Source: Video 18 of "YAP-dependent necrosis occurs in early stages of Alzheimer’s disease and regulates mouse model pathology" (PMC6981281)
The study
The authors examine when and how neurons die in Alzheimer's disease, using mouse models, patient brain tissue and human iPSC-derived neurons. The cultured neurons carry the Swedish APP mutation (KM670/671NL), introduced by genome editing into a normal iPSC line.

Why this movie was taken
It belongs to a set testing AAV-YAPdeltaC, a virus expressing a neuronal isoform of the transcriptional co-activator YAP, against an empty control virus (AAV-NINS). From the file order, this is most likely the homozygous APP-mutant neurons given AAV-YAPdeltaC; the available legend is cut off before this entry, so genotype and treatment are inferred. Red: ER-Tracker (endoplasmic reticulum, ER). Green: BTA1 (intracellular amyloid beta). Red-green overlap looks yellow. The grey background appears to be transmitted light. Single panel. Virus was added 6 days before staining. The methods give a ×60 objective and images every 30 min for 48 h; the file has 33 frames, with no visible clock or scale bar.

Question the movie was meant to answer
How do the ER, the amyloid signal and the shape and survival of these neurons behave over time under this treatment?

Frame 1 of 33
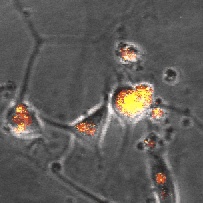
These human neurons make mutant APP, and the experiment asks whether extra YAPdeltaC helps them cope with it. The Swedish mutation favours β-secretase cleavage, so more amyloid beta is produced as APP travels through the secretory and endosomal pathway. The ER, where APP is folded, also stores calcium and senses stress. YAP works with TEAD factors to drive survival genes. In earlier work on other models, loss of this activity led to a slow necrosis in which the ER swells, so ER size and cell outline are the readouts to follow here.

The culture already holds neurons in different states. Two angular neurons keep tapered somata and a shared neurite, and one sends out a long branching process, which suggests an intact cytoskeleton. Their ER-Tracker signal is confined to a modest perinuclear patch with patchy BTA1 overlap. Beside them, a rounded, two-lobed body, either one deformed soma or two cells pressed together, is packed with ER-Tracker and BTA1. It may be carrying a heavy amyloid load with expanded ER, but the signal is saturated and rounding thickens a cell, so neither is proven. Small round bodies nearby, some still labelled, are probably remnants of neurons or neurites that degenerated before filming.

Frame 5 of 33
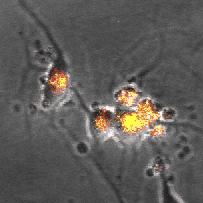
The neurons are drawing together into a tighter cluster, a change in adhesion and traction rather than clear cell death. The angular neuron farther out moves toward the group, and its once-kinked outer process straightens as if under tension. Its partner shortens and rounds up against the two-lobed body while keeping their shared neurite. Actomyosin pulling along neurites, with cell-cell adhesion outcompeting grip on the substrate, would probably explain this. Stage drift would not, because the elongated cell below moves away from the group.

The two lobes now differ more clearly in brightness and angle, favouring two pressed-together cells over one deformed soma. The labelled round body above also joins the group, so it may be a rounded cell rather than a remnant, although debris can be dragged along too.

No neuron shows sustained ER swelling or rupture. The partner's ER-Tracker signal nearly vanishes and then returns, which focus or thickness could explain, so it is not evidence of ER loss.

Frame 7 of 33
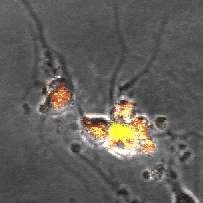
The cluster is still contracting into an aggregate. The partner neuron now abuts the brightest cell, the smaller labelled bodies pack around it, and the outer neuron comes closer while the elongated cell below keeps moving away, so traction and adhesion remain the best explanation. Two long processes now rise from the cluster, one straighter and the other more distinct than before. They may be anchored neurites pulled taut, although refocusing could also sharpen them.

The outer neuron loses its broad, tapered junction with its process and becomes rounder. The process now seems to run alongside the soma, so a neighbour's neurite may have been mistaken for its own. This rounding could be early stress or simply reduced grip on the substrate.

The brightest cell's ER-Tracker and BTA1 area widens, with a stronger bright edge and an unlabelled pocket near its lower side. The pocket may be the nucleus, which an ER dye leaves dark, or a vacuole. The wider label could mean ER expansion, but saturation, thickening and overlap could look similar. No neuron visibly ruptures.

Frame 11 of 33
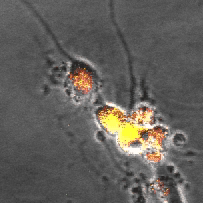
The partner neuron is rounding up against the brightest cell while its ER-Tracker and BTA1 signals rise together. After a brief dip its label climbs over three intervals, from a small perinuclear patch to a saturated core, and its outline becomes a smooth oval with a bright edge. ER expansion with amyloid accumulation is possible, but a parallel rise is also what a thickening, rounding cell would give, so neither is proven.

Traction is remodelling the neurites. One of the two processes above the cluster shortens to a thick stub, probably by retraction, while the other loses its kink and straightens as its branch point shifts toward the cluster. The outer neuron gets no nearer overall, but its soma now tapers directly into its long process, which weakens my suggestion that this belonged to a neighbour.

The brightest cell's label stops widening, and its unlabelled pocket persists, so it is a real structure, either a displaced nucleus or a vacuole. No neuron visibly ruptures.

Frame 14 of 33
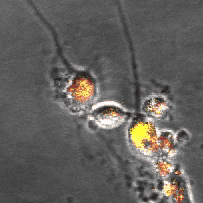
The compact aggregate is loosening, and its cells are now held together by narrow tethers. The partner neuron separates from the brightest cell, which confirms that these are two cells. It becomes a smooth, bright-edged lens with tapered ends, stretched between the outer neuron and a thin link to the brightest cell and the long process. Tension along these links probably shapes it. The labelled body above also comes free.

The partner's saturated ER-Tracker and BTA1 core shrinks over two intervals, then almost vanishes within the next one. Its intact, refractile outline argues against frank rupture. Lifting out of focus would explain both the signal loss and the brightness, although dye leakage remains possible. Its earlier rise therefore cannot be read as steady ER expansion or amyloid build-up.

The brightest cell rounds into an oval, and its unlabelled pockets change shape and shrink. Labelled ER passing over a nucleus as the cell turns could do this, so the change does not settle whether the pocket is a nucleus or a vacuole. The outer neuron keeps its label while its process bends near the soma.

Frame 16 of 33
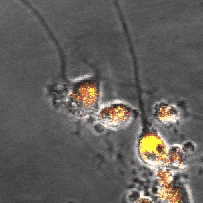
The partner neuron regains its ER-Tracker and BTA1 label over two intervals, from a thin crescent to a broad patch, while its bright rim thins and its outline stays intact. This recovery favours a temporary change in height or focus over dye leakage, and the cell has evidently not ruptured.

The brightest cell pulls farther from the partner and becomes a teardrop, its soma tapering into the long straight process with label reaching the taper. That process is therefore probably its own neurite, still anchored far away and under tension. Its unlabelled pocket enlarges, then is split by a labelled strip into a smaller lower pocket and a dark spot beside it. A nucleus partly covered by ER could look like this, as could two vacuoles. Companion neurons in the same study carry a similar unlabelled oval that looks like a nucleus. The saturated label shows no clear net ER expansion.

The outer neuron becomes angular, with a flat upper edge and a faint projection at one corner, so its earlier rounding was reversible. Its long process now curves smoothly to the opposite corner, perhaps as tension redistributes.

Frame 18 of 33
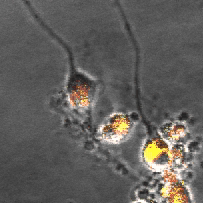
The brightest cell is reorganising inside: its saturated ER-Tracker and BTA1 signal gathers to one side, while a large unlabelled pocket opens below it and a dim zone spreads near the neurite base, with a labelled bridge between. The lower pocket lasts through both intervals, as a nucleus or stable vacuole would. Displaced organelles or rotation could explain this. The smaller saturated area shows redistribution and says little about ER volume, because a swollen ER would also dilute its label. Its soma rounds again and its neurite thins and bends near the base, probably because the pull has eased or changed direction.

The partner draws out a thin link toward that neurite, then becomes a compact, tilted oval with a dark bead where the link had been, suggesting that the tether retracted or broke. It keeps its label and outline.

The outer neuron regains a tapered junction with its process, supporting ownership, while its label gathers at the opposite end. A faint beaded strand now leads from it toward the lower cells, perhaps a fragmenting neurite or debris on a thin fibre.

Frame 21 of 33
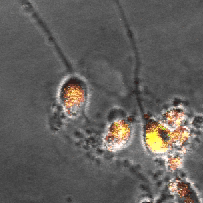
The partner neuron begins to swell outward: a smooth, dim dome appears on its upper side within one interval, roughly doubles in visible area in the next and then holds. Domes that look the same bulge from untreated homozygous neurons in this study's companion movies, which the authors present as ER ballooning, so this is a candidate for that event. The dome carries almost no ER-Tracker or BTA1, which does not exclude ER, since a fluid-filled lumen would probably dilute a dye bound to its membrane. A plasma-membrane bleb or an unlabelled neighbour could look similar. The soma keeps its label and outline.

The outer neuron rounds again, losing its corner and tapered junction for a smooth oval with a bright rim, while its label spreads upward. Its long process straightens, develops small swellings, and its far end comes just into view, so retraction may be starting. Rounding reversed before, so it is not proof of dying.

In the brightest cell, the unlabelled pocket travels steadily from below to the upper side facing its neighbours, as saturated label fills the lower side. This continuous path suits one persistent body, most likely the nucleus, carried by rotation.

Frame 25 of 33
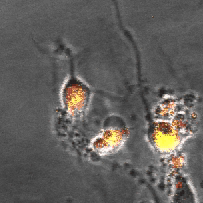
The outer neuron is withdrawing its long process, the clearest loss of structure so far. Over four intervals the far end moves steadily toward a nearly stationary soma, about halving the distance between them and leaving a short, bent stalk tipped by a dark, irregular swelling with fine strands trailing behind. This looks like a retraction bulb: the distal end has probably lost its anchorage, and cortical tension with microtubule disassembly may be pulling it in. The soma keeps its label and ends angular, with a faint side process toward its neighbours, so it shows no sign of rupture.

The partner's dome persists and moves with its soma, making it more likely to belong to this cell. Ordinary blebs retract in one to two minutes [PMC4632591], so a dome lasting several intervals is not a simple bleb. It could be a ballooned ER compartment or a lasting fluid-filled swelling of the membrane; almost absent ER-Tracker does not separate these. Beneath it, the soma tilts and elongates.

The brightest cell keeps its neurite, and its pocket stays on the upper side, partly veiled by label at times, without clear net ER expansion.

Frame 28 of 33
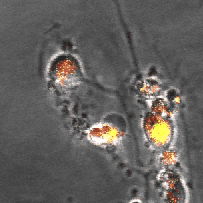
The outer neuron is now moving its soma up its own shortened process. The dark swelling at the tip, which had been drawn in, stays nearly in place while the cell body advances toward it and takes up the stalk, fastest in the last interval, so the swelling now has some grip. Actomyosin contraction probably drives the movement. The soma ends broad and domed, with weaker ER-Tracker and especially BTA1 signal, but flattening or focus could explain that. Its side process darkens and appears to continue past the partner toward the lower cells, so this neuron still has a neurite.

The brightest cell loses its tapered link to the long process and becomes a smooth oval, suggesting detachment, or that the neurite was never its own. Its pocket is covered, leaving a compact saturated core without clear ER expansion.

The partner's dome tilts with its soma but barely grows, so the swelling looks stable while the soma flattens. No neuron visibly ruptures.

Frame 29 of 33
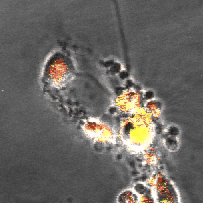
The aggregate contracts abruptly within this one interval. The brightest cell swings in beside the partner, the labelled bodies above it pack onto its upper side, and the long process that ran between the two cells can no longer be followed there. The outer neuron moves little, so stage drift cannot explain this; released tension along a neurite is a likely cause. ER-Tracker and BTA1 brighten together in the packed bodies as the brightest cell gains a thick, bright rim. Stacking and rounding could produce both, so I would not call this ER expansion. Its unlabelled pocket reappears on the upper side facing the partner, again consistent with one persistent body.

The partner's large dome cannot be made out in this frame, leaving at most a small dim bulge. It may be hidden or compressed as the soma turns and neighbours press in, or it may have deflated; one frame cannot tell. The soma keeps its label and refractile outline, which argues against whole-cell rupture so far.

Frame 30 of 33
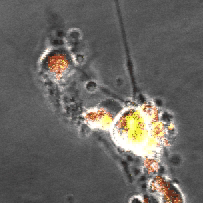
The aggregate tightens into a single mass. The brightest cell rounds up and now presses directly against the partner, while the labelled bodies that sat above it slide to its far flank. Its outline looks larger, with a very thick bright rim, which could mean swelling but also rounding, lifting or overlap with those bodies. Its ER-Tracker and BTA1 core lengthens but is saturated, so ER expansion remains unproven. The pocket is reduced to a dark crescent on the upper side, largely veiled by label.

The partner again shows a broad, dim dome with almost no label, so it was probably compressed or hidden, or it has refilled. The swelling has therefore outlasted the cluster's collapse, which is compatible with a ballooned ER compartment or a lasting membrane swelling, and the labelled soma remains refractile.

The long process now clearly reaches the cluster again, so it was not lost. Around the outer neuron, unlabelled round bodies appear near its old process and side, perhaps blebs or neurite swellings, or moved debris. Its soma keeps its label without visible rupture.

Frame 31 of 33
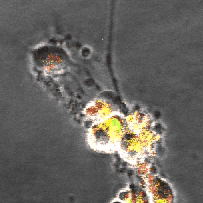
The packed mass opens into at least two rounded bodies, each with its own bright rim and unlabelled pocket. The enlarged outline I considered possible swelling was therefore probably overlap between neighbours, although constriction of one soma cannot be excluded. The brightest cell appears to slide beneath the partner, and its pocket now faces the outer lower side, consistent with rotation if it is the same body. The long process bends and shifts with the cluster, so it is still mechanically coupled to it.

One spot in the brightest cell now has BTA1 exceeding ER-Tracker. This could be amyloid in a compartment outside the ER, but a single saturated frame cannot show new accumulation.

The partner becomes more compact and keeps its nearly unlabelled dome, so the swelling, whether of ER or membrane, persists without rupture.

The outer neuron broadens and flattens as its label shrinks to a sparse patch. Thinning or focus could explain this, and dye loss from a failing cell remains possible, but its outline is still continuous.

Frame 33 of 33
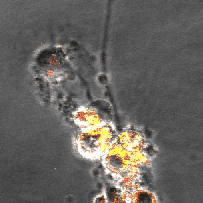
The outer neuron is now the likeliest to be failing. Its ER-Tracker patch holds for one interval, then falls to about half that area, in dim specks with almost no BTA1, while its bright rim fades and its border turns granular. Dye loss from a leaky membrane would fit, but so would flattening, and no rupture is visible.

The partner keeps its label and its nearly unlabelled dome, which is partly overlain by the long process and shows no clear growth. It remains either a stalled ER balloon or a lasting membrane swelling. The brightest cell keeps its pocket, and its neighbour's becomes a sharp oval bordered by label, as expected for a nucleus. The BTA1-dominant spot shrinks and then disappears, so it was not lasting amyloid accumulation.

The cluster slides along the line of the long process, which straightens, so traction continues; its distance from the outer neuron hardly changes. A small round body appears to travel from the outer neuron's side to this process, so it is probably detached debris or a vesicle.

The movie ends with several labelled neurons intact and no visible rupture, but one possible ER balloon persists, and without a matched control this cannot show whether YAPdeltaC protected them.

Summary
These human neurons carry APP with the Swedish mutation, which favours amyloid beta production along the secretory and endosomal route. In the authors' account, intracellular amyloid traps YAP in the ER, nuclear YAP falls, and the ER expands until the cell ruptures [PMC8251586]; YAPdeltaC is meant to restore that survival signal. Frame spacing is uncertain: 30-min intervals would make the movie 16 h long, whereas 33 frames spread over the stated 48 h would be exactly 1.5 h apart, so events are given by frame.

In frames 1–7, dispersed neurons drew into an aggregate, probably by neurite traction and cell-cell adhesion. By frame 14 it had loosened into tethered cells, and the partner neuron lost its label, then regained it by frame 16 while its outline stayed intact. A nearly unlabelled dome appeared on the partner at frame 19 and roughly doubled in visible area by the next frame. The outer neuron's long process shortened to a stalk between frames 21 and 25, and its soma then advanced toward the stalk's dark swelling by frame 28. The aggregate contracted abruptly at frame 29. By frame 33 the outer neuron had lost most of its label, while several clustered neurons kept theirs.

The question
The movie answers partly. Shape is clearest: neurons round, cluster, separate and repack, and one withdraws its long process. ER-Tracker and BTA1 largely rise and fall together, tracking cell thickness, overlap and focus, and saturate in the brightest cell, so amyloid accumulation is not shown. The ER may still have responded: the partner's dome looks like the dim balloons in the study's homozygous companion movies (3 and 9), which the authors present as ER ballooning. Here its ER origin is unproven. Several labelled bodies remain at the end, and no rupture is visible. The outer neuron may be failing (frames 31–33), but flattening could also dim it, and no death marker was used.

Protection by YAPdeltaC cannot be judged, and even the treatment is uncertain. In the companion set, neurons in Movies 14 and 15 mostly keep tapered somata and neurites, while Movie 17 forms a dim dome as this one does. Each is only one field, but this raises the possibility that this movie belongs to the empty-virus arm; the full legend is needed.

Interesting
The partner's dome lasts from frame 19 to the end, hidden only at frame 29. Blebs normally retract in one to two minutes [PMC4632591], so a lasting structure is likely, either a ballooned ER whose lumen dilutes the dye or a membrane swelling that excludes ER. Confidence is moderate that it belongs to this cell and low for its origin. An ER-lumen (KDEL) reporter, a membrane dye and propidium iodide, imaged every minute in 3D, would separate them.

The brightest cell's unlabelled pocket moves from its lower to its upper side between frames 17 and 22, most likely a nucleus carried by rotation, since companion neurons show a similar nucleus-like oval. Confidence is moderate until frame 28, then low because cells overlap. Hoechst or a histone reporter would confirm it, and blocking dynein or myosin would test the driver.

The outer neuron loses its long process several frames before its label fades, so neurite loss might precede soma failure. Confidence is low, with one cell and possible flattening. Tubulin, calcium and viability reporters in many neurons, with and without YAPdeltaC, would test the order.

